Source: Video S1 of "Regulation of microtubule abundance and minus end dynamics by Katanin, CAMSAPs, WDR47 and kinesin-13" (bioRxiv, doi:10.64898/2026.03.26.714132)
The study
The authors use purified proteins on glass, with no cells, to test how the microtubule-severing enzyme katanin acts on dynamic microtubules, alone or with other microtubule regulators.

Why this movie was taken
It is the katanin-only concentration series. Microtubules grow from GMPCPP-stabilised seeds fixed to the coverslip, in 15 µM porcine brain tubulin with GTP and ATP at 30 °C. Seeds contain 12% fluorescent tubulin, the free tubulin mix about 3%. Tubulin is yellow; katanin p60/p80C (mouse p60 with the C-terminal part of p80, labelled with Alexa Fluor 647) is cyan. Four panels, each a separate assay: 40 nM katanin (top left), 100 nM (top right), 200 nM (bottom left), 400 nM (bottom right). Microtubules had already been growing before filming; katanin mix replaces the solution about 5 min into the movie, marked "Flow-in with katanin". TIRF microscopy, one frame every 3 s, clock 00:00 to 20:00 min. Scale bar 5 µm.

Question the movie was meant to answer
What happens to the microtubules, and where is katanin seen, after flow-in at each concentration?

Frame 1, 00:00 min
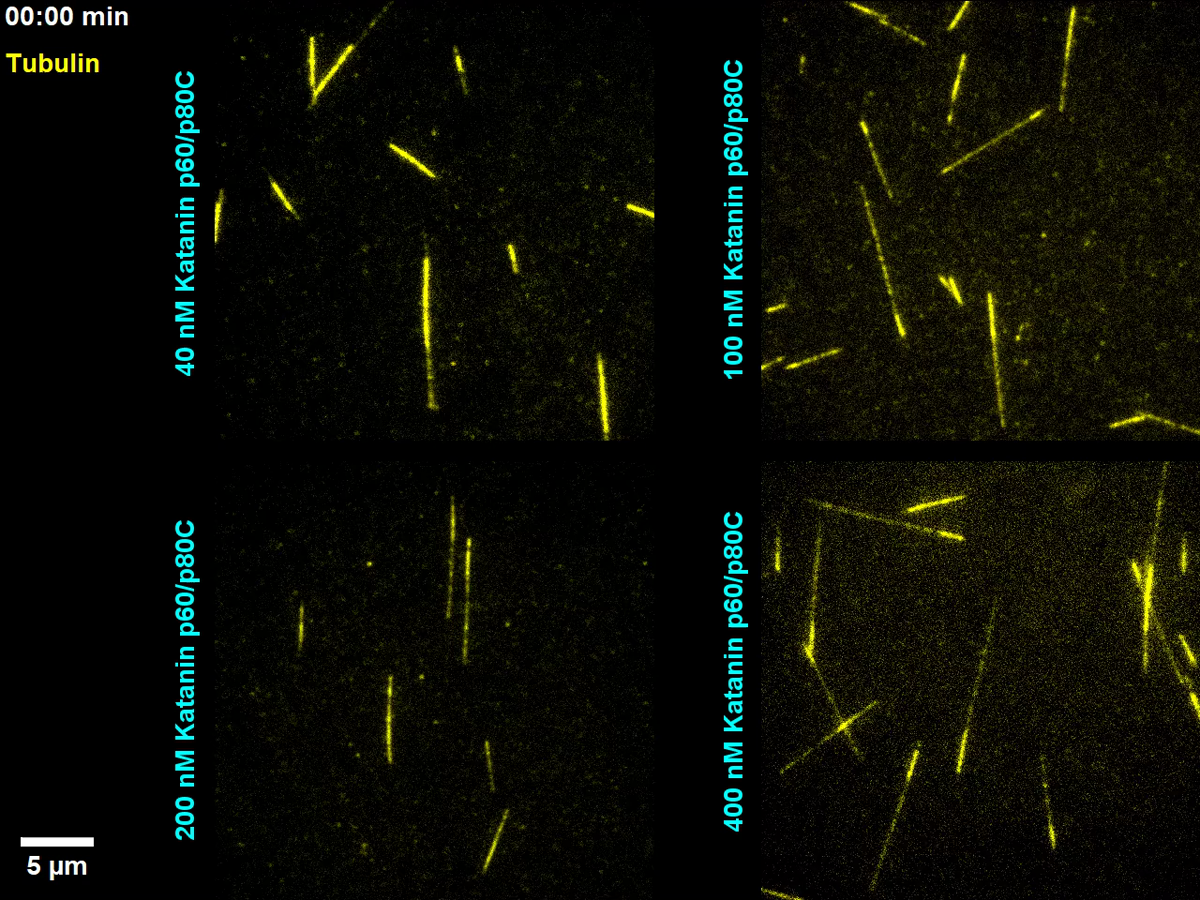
Each microtubule here is a polymer of αβ-tubulin built out from a short seed fixed to the glass. The seed holds GMPCPP, which hydrolyses very slowly, so it does not depolymerise on its own. The extensions add GTP-tubulin at their tips and hydrolyse it behind, leaving a GDP lattice that shrinks when the GTP cap is lost. Plus ends are known to grow faster and longer than minus ends.

Katanin is an AAA ATPase. From other work, p60 assembles into hexamers that pull on tubulin's C-terminal tails and extract subunits, while the p80 C-terminal region supports p60 binding and activity. Enough extraction cuts the lattice; smaller damage can be refilled by free tubulin. The experiment asks how the katanin dose shifts this balance on lattice, ends and seeds.

For now the microtubules are in their pre-katanin state, with no katanin signal in any panel. Heavily labelled seeds carry fainter extensions, often much longer on one side, probably the plus end. Lengths already differ: several extensions in the 400 nM assay reach roughly 10 µm, whereas many seeds in the 40 nM assay carry little polymer. Each assay is therefore best compared with its own baseline. A single frame cannot show which ends are growing or shrinking.

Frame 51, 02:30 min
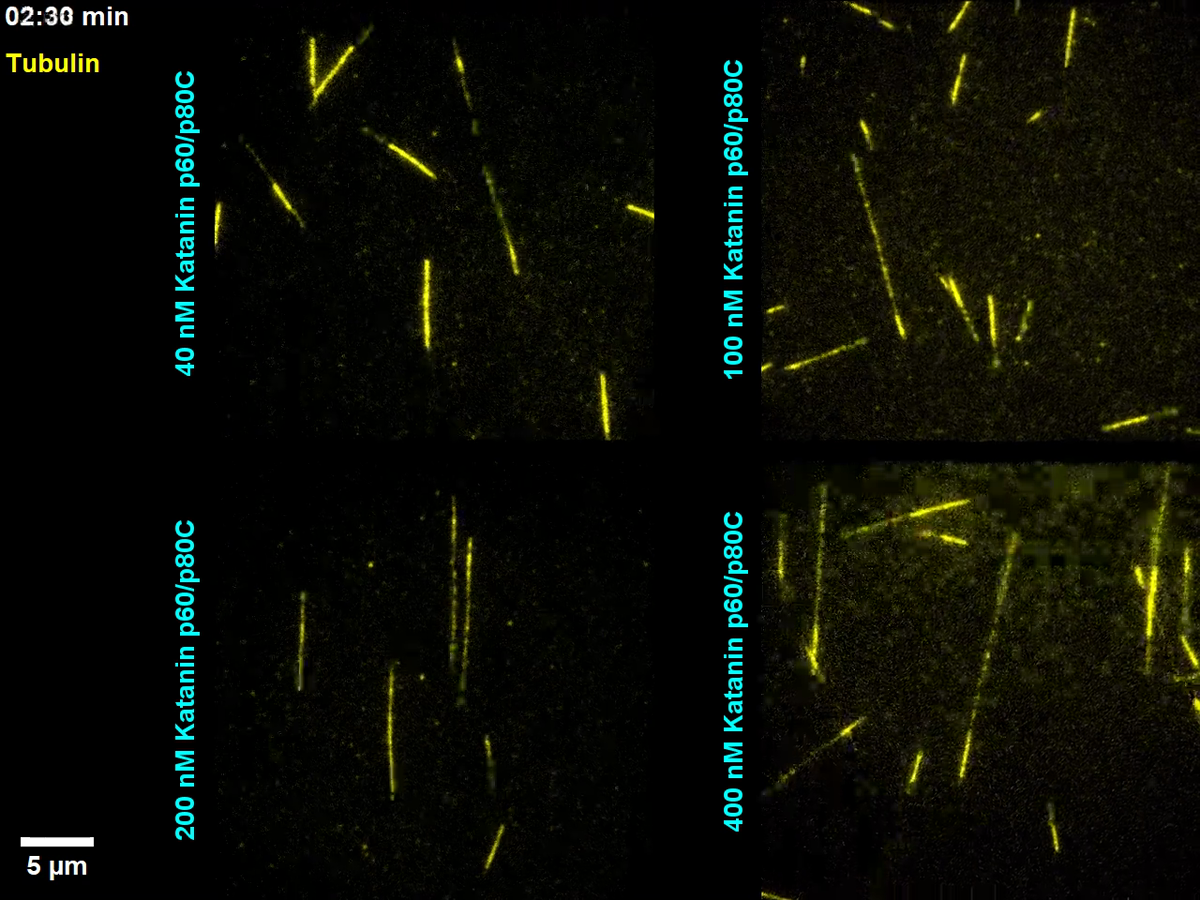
The microtubules are undergoing ordinary dynamic instability, and no katanin signal is visible yet, so this is each assay's baseline. In the 40 nM assay a seed that was almost bare adds a 5–6 µm extension over the interval, and in the 400 nM assay a long microtubule lengthens by about 4 µm. Both elongate at roughly 2 µm/min as GTP-tubulin joins their tips.

Shrinkage is much faster. One extension in the 100 nM assay loses over 5 µm within the first 24 s, then starts a short regrowth from its seed by the end of the interval. Other long extensions collapse at different times in the 40, 100 and 400 nM assays. Such unsynchronised losses fit chance loss of the GTP cap, after which strained GDP protofilaments probably peel apart.

The shrinking polymers stop at their seeds, which persist as GMPCPP predicts. Loss of an extension after flow-in will therefore not by itself show severing; internal breaks or seed erosion would be stronger evidence.

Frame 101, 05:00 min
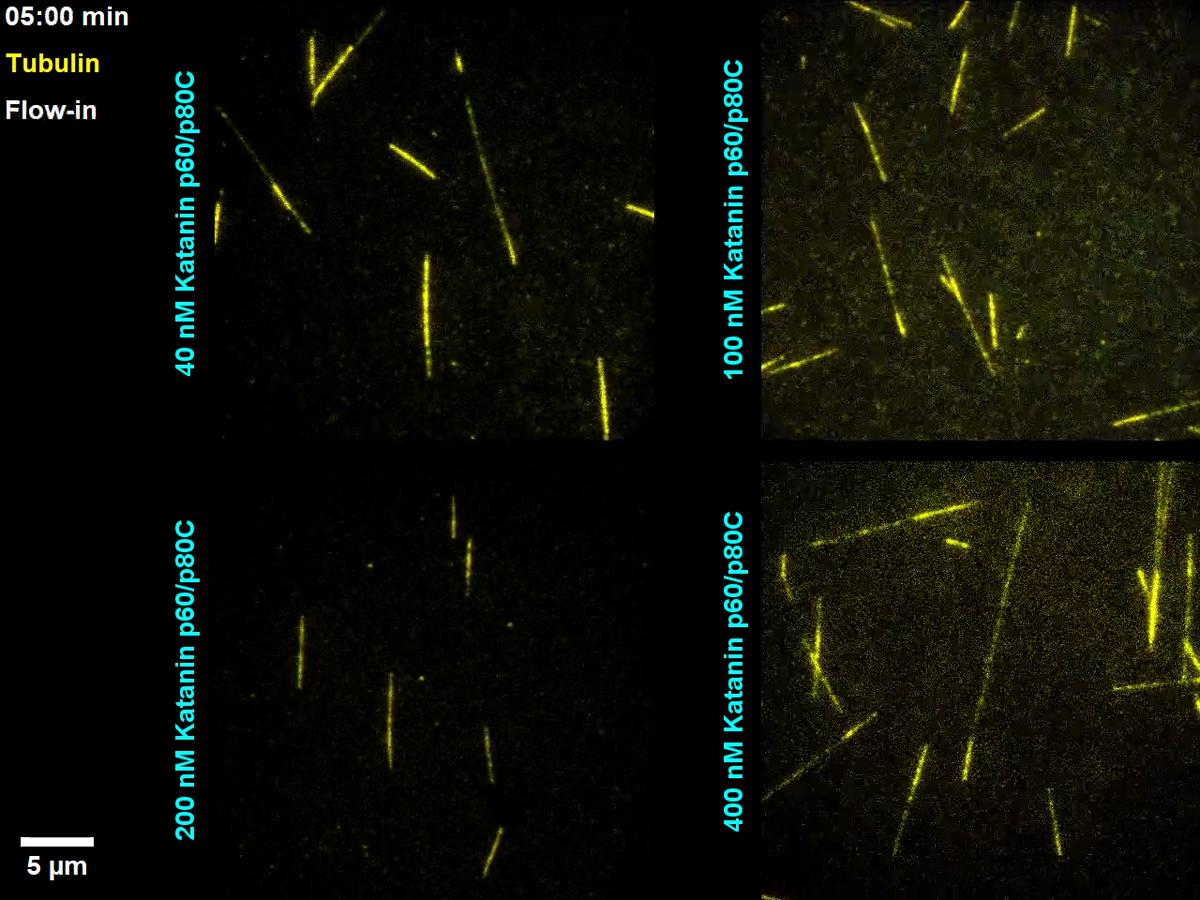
The microtubules go on cycling between slow growth and sudden collapse right up to solution exchange. In the 40 nM assay a long extension adds about 5 µm, again near 2 µm/min. The 200 nM assay loses its longest polymers: one of roughly 9 µm still stands at 03:45 but is gone down to its seed by 04:09, so GDP lattice is lost at about 20 µm/min or faster. In the 400 nM assay a nearly bare seed builds a new extension of about 5 µm.

In the 100 nM assay a long microtubule loses over 7 µm from its tip between 04:36 and the flow-in mark. Its remaining lattice is continuous, no katanin signal decorates it, and neighbours stay long, so this looks like ordinary catastrophe rather than severing.

Katanin will therefore meet mostly short polymers at 200 nM but several long extensions at 400 nM, which makes total polymer a poor comparison between doses.

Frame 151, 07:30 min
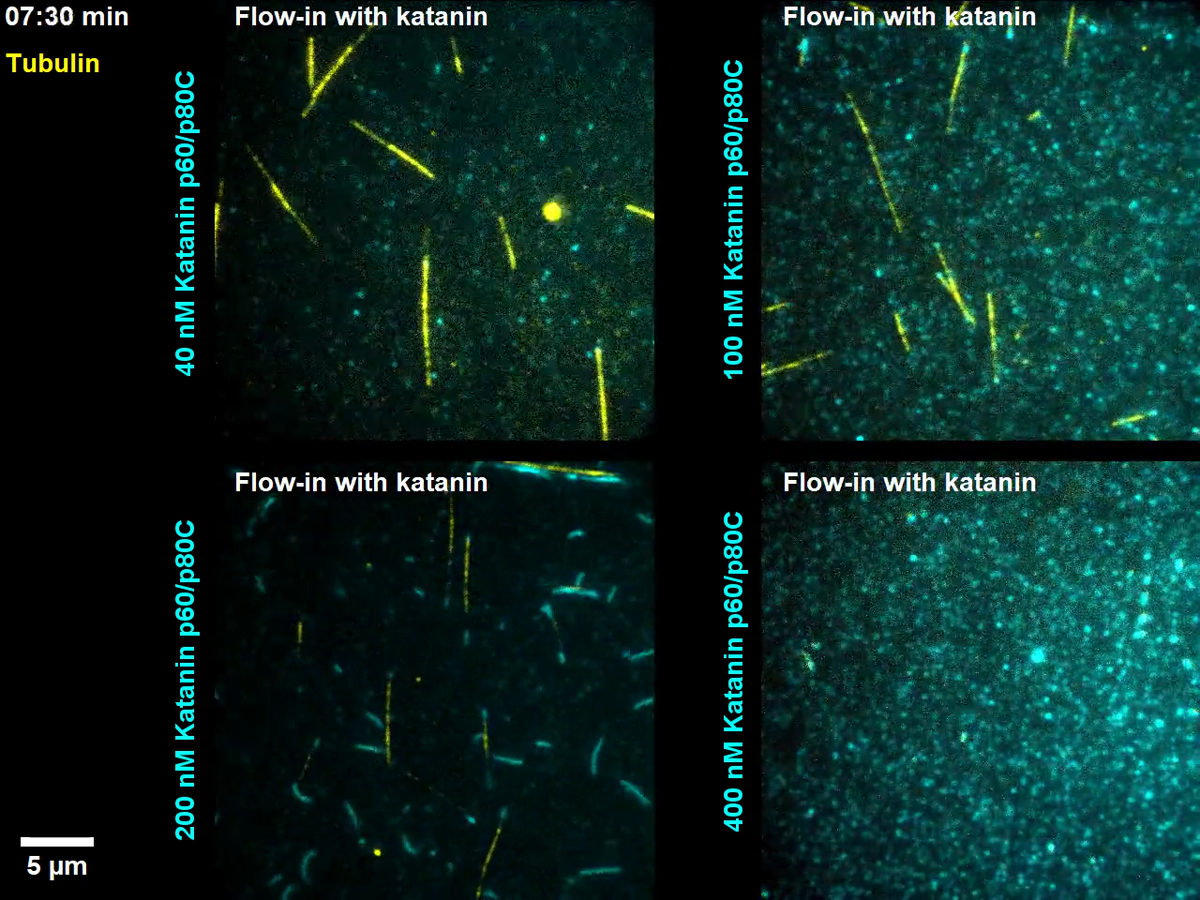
At 400 nM, katanin destroys the microtubules, including their GMPCPP seeds. It binds seed ends first, within about 10 s of flow-in, and coats seeds and remaining extensions by 05:24. Most extensions shorten to their seeds by 05:36, internal gaps split the rest and the seeds by 06:15, and fragments dwindle to remnants by 07:30. Gaps within stable seeds are evidence for severing that tip catastrophe could not supply; probably tubulin extraction outpaces refilling.

At 40 nM, one long extension collapses to its seed by 06:03 and others grow, with little katanin on the lattice, so dynamic instability continues. At 100 nM, katanin gathers as spots at microtubule ends more than along the lattice; in cells, overexpressed p60:p80 likewise decorates growing tips (PMC5668312). One weakly decorated microtubule lengthens by about 4 µm. Another gains katanin at its tip by 07:06, then loses about 4 µm within 6 s, leaving the roughly 1 µm seed it started from. That looks like catastrophe, which tip-bound katanin may have triggered, rather than cutting.

At 200 nM, most seeds survive and some extensions grow. From about 06:03, short, often curved rods land away from the seeds. Several of the first carry clear tubulin, some before katanin is visible on them, so they are probably short microtubule pieces, perhaps severed elsewhere. Later arrivals show mostly katanin.

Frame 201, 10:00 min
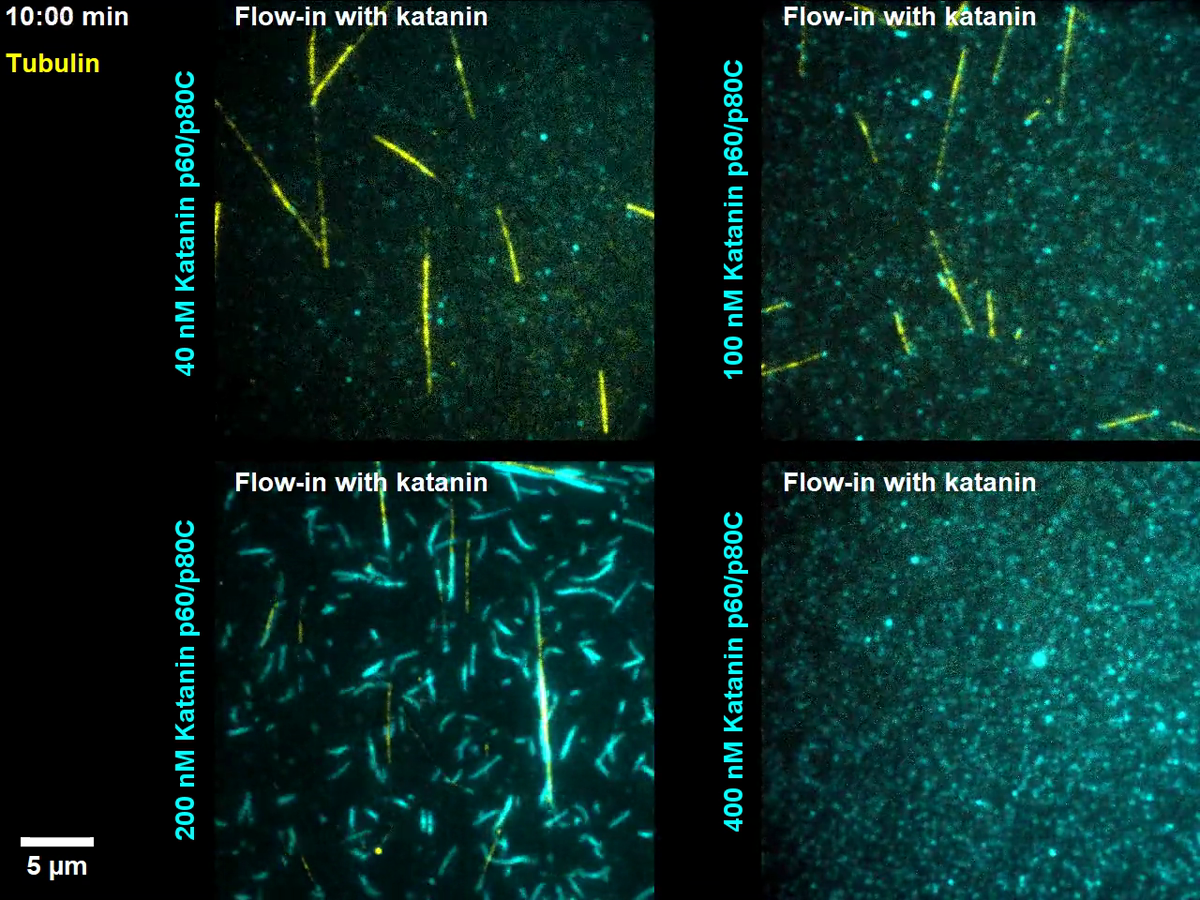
At 200 nM, katanin-rich rods multiply severalfold to crowd the surface, yet much of the polymer they coat is not destroyed. A katanin-coated polymer about 15 µm long, probably a bundle, appears between 07:30 and 07:54, far too fast for growth near 2 µm/min, so it must have come from solution. Its clear tubulin core shows that katanin-coated microtubules can land here; in most short rods the tubulin signal is faint, as expected of polymer built from 3% rather than 12% labelled tubulin, so rods without microtubules are not excluded. The bundle stays continuous to 10:00, so dense katanin alone does not guarantee rapid cutting; bundling may shield it. Nearby seeds stay poorly decorated, and one shrinks from about 1 µm to a dot.

At 400 nM, the last remnants vanish and nothing regrows. No templates are left, and any new polymer would meet the same katanin, so the movie cannot separate failed nucleation from continued destruction.

At 100 nM, one long extension collapses by 08:45 and partly regrows, while another gains about 4 µm, with katanin near its tip. At 40 nM, growth and shrinkage continue with little katanin on the lattice.

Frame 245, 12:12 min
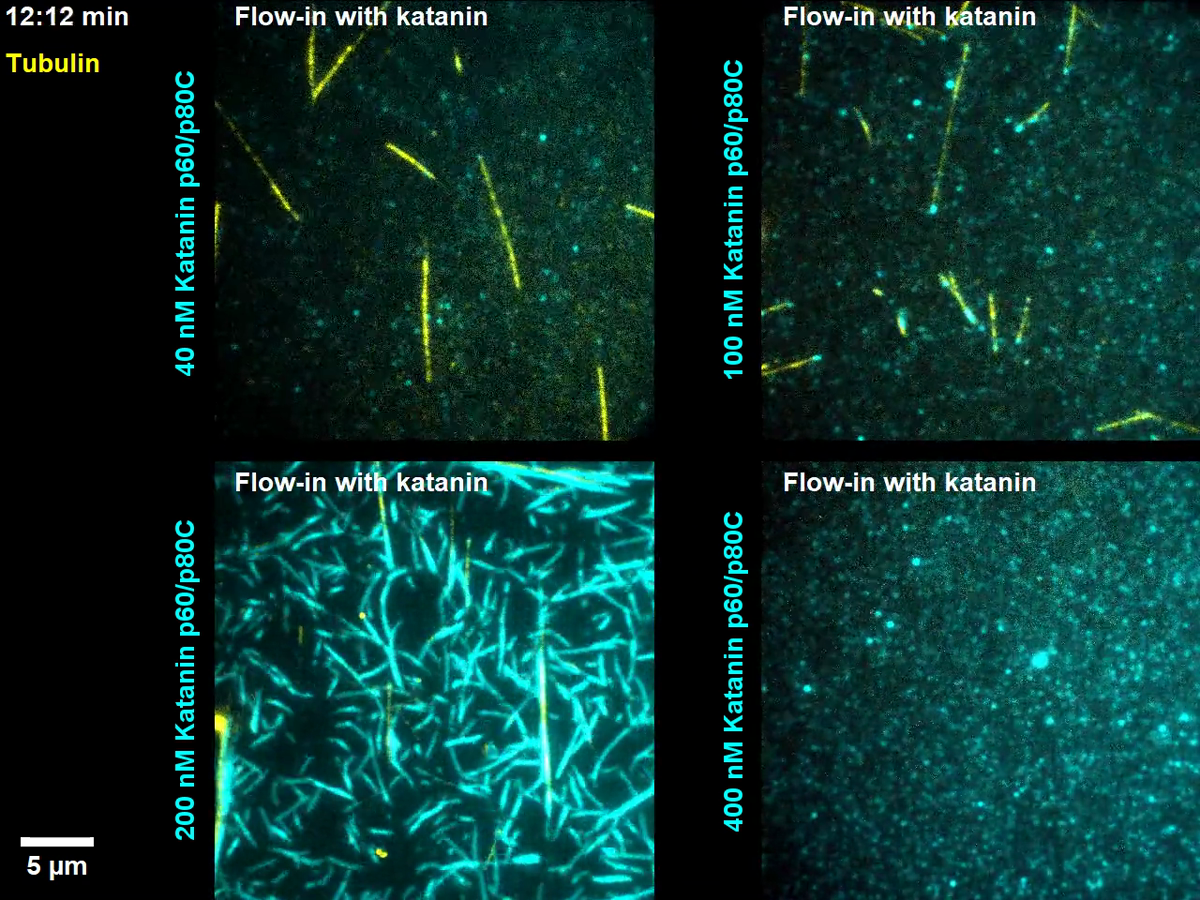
At 200 nM, katanin-rich polymers keep accumulating: the short rods of 10:00 have become a dense mesh covering about a third of the surface, many of them longer or joined end to end. Arrival from solution still contributes, because a coated bundle about 8 µm long, with tubulin in its core, appears at the field edge between 11:27 and 11:51. Growth or bundling at the surface probably adds to it. Faint tubulin is now detectable in roughly half of the brightest rods, which favours microtubules under those coats; the others remain open. The long bundle persists, while a short polymer that had landed beside a seed is lost by 11:33 and the seed itself stays. At 400 nM nothing regrows and no rods form, so more katanin does not simply give more of them.

At 100 nM, katanin and loss coincide: a seed with a heavily labelled core of about 2 µm loses its short extension and then erodes to a katanin-bearing stub of about 1 µm. A neighbour loses about 3 µm. Yet katanin also rides on growing ends: one short polymer carries a katanin patch at its tip while lengthening at only about 0.5 µm/min, so tip-bound katanin may slow assembly.

At 40 nM, dynamic instability continues with scant katanin: an 11 µm extension collapses by 10:45, and another microtubule gains about 4 µm.

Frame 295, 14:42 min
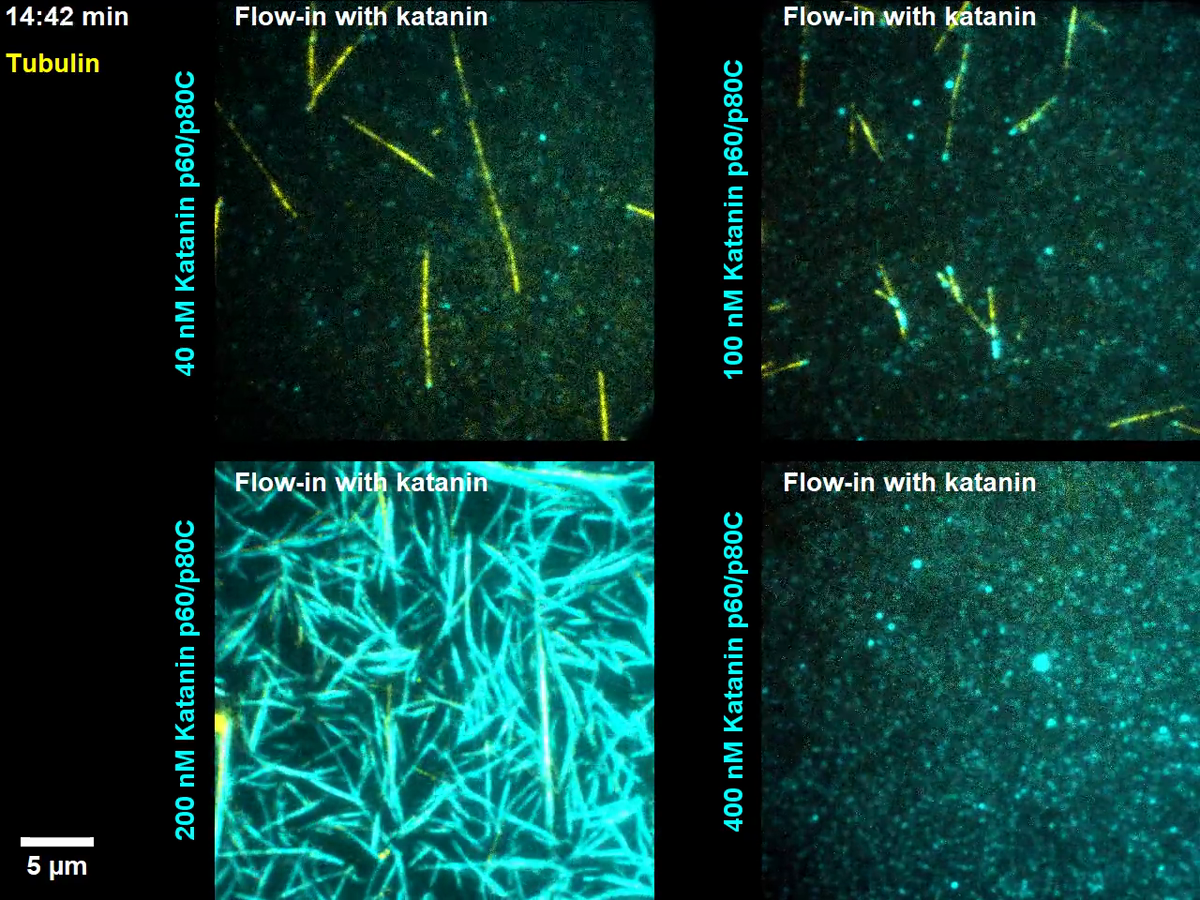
At 200 nM, katanin-coated rods lengthen and bundle in place as well as accumulate, turning the mesh into long overlapping polymers and fan-like clusters that cover about half the surface. One rod beside a faint tubulin segment reaches about 8 µm by 13:27 and then persists. Tubulin is now detectable in about two-thirds of the brightest rods, and the red-labelled seeds fade meanwhile, so the gain is not a general brightening; it favours microtubules growing under a katanin coat. The long bundle remains continuous, so heavy decoration again fails to cut it.

At 100 nM, loss and growth occur side by side. A long microtubule still lengthens slowly with a katanin cap on its tip until about 13:03; the cap shrinks, and by 13:42 the microtubule has lost about 6 µm. Katanin at a tip may therefore prime catastrophe, though one case does not prove it. A polymer of about 4 µm vanishes between 13:21 and 13:42. Yet the stub eroded earlier regrows to 4–5 µm while carrying katanin, so a damaged remnant can probably still template assembly.

At 40 nM, growth dominates: one microtubule adds about 3.5 µm, and two extend toward each other until they nearly meet, with scant katanin. At 400 nM nothing regrows.

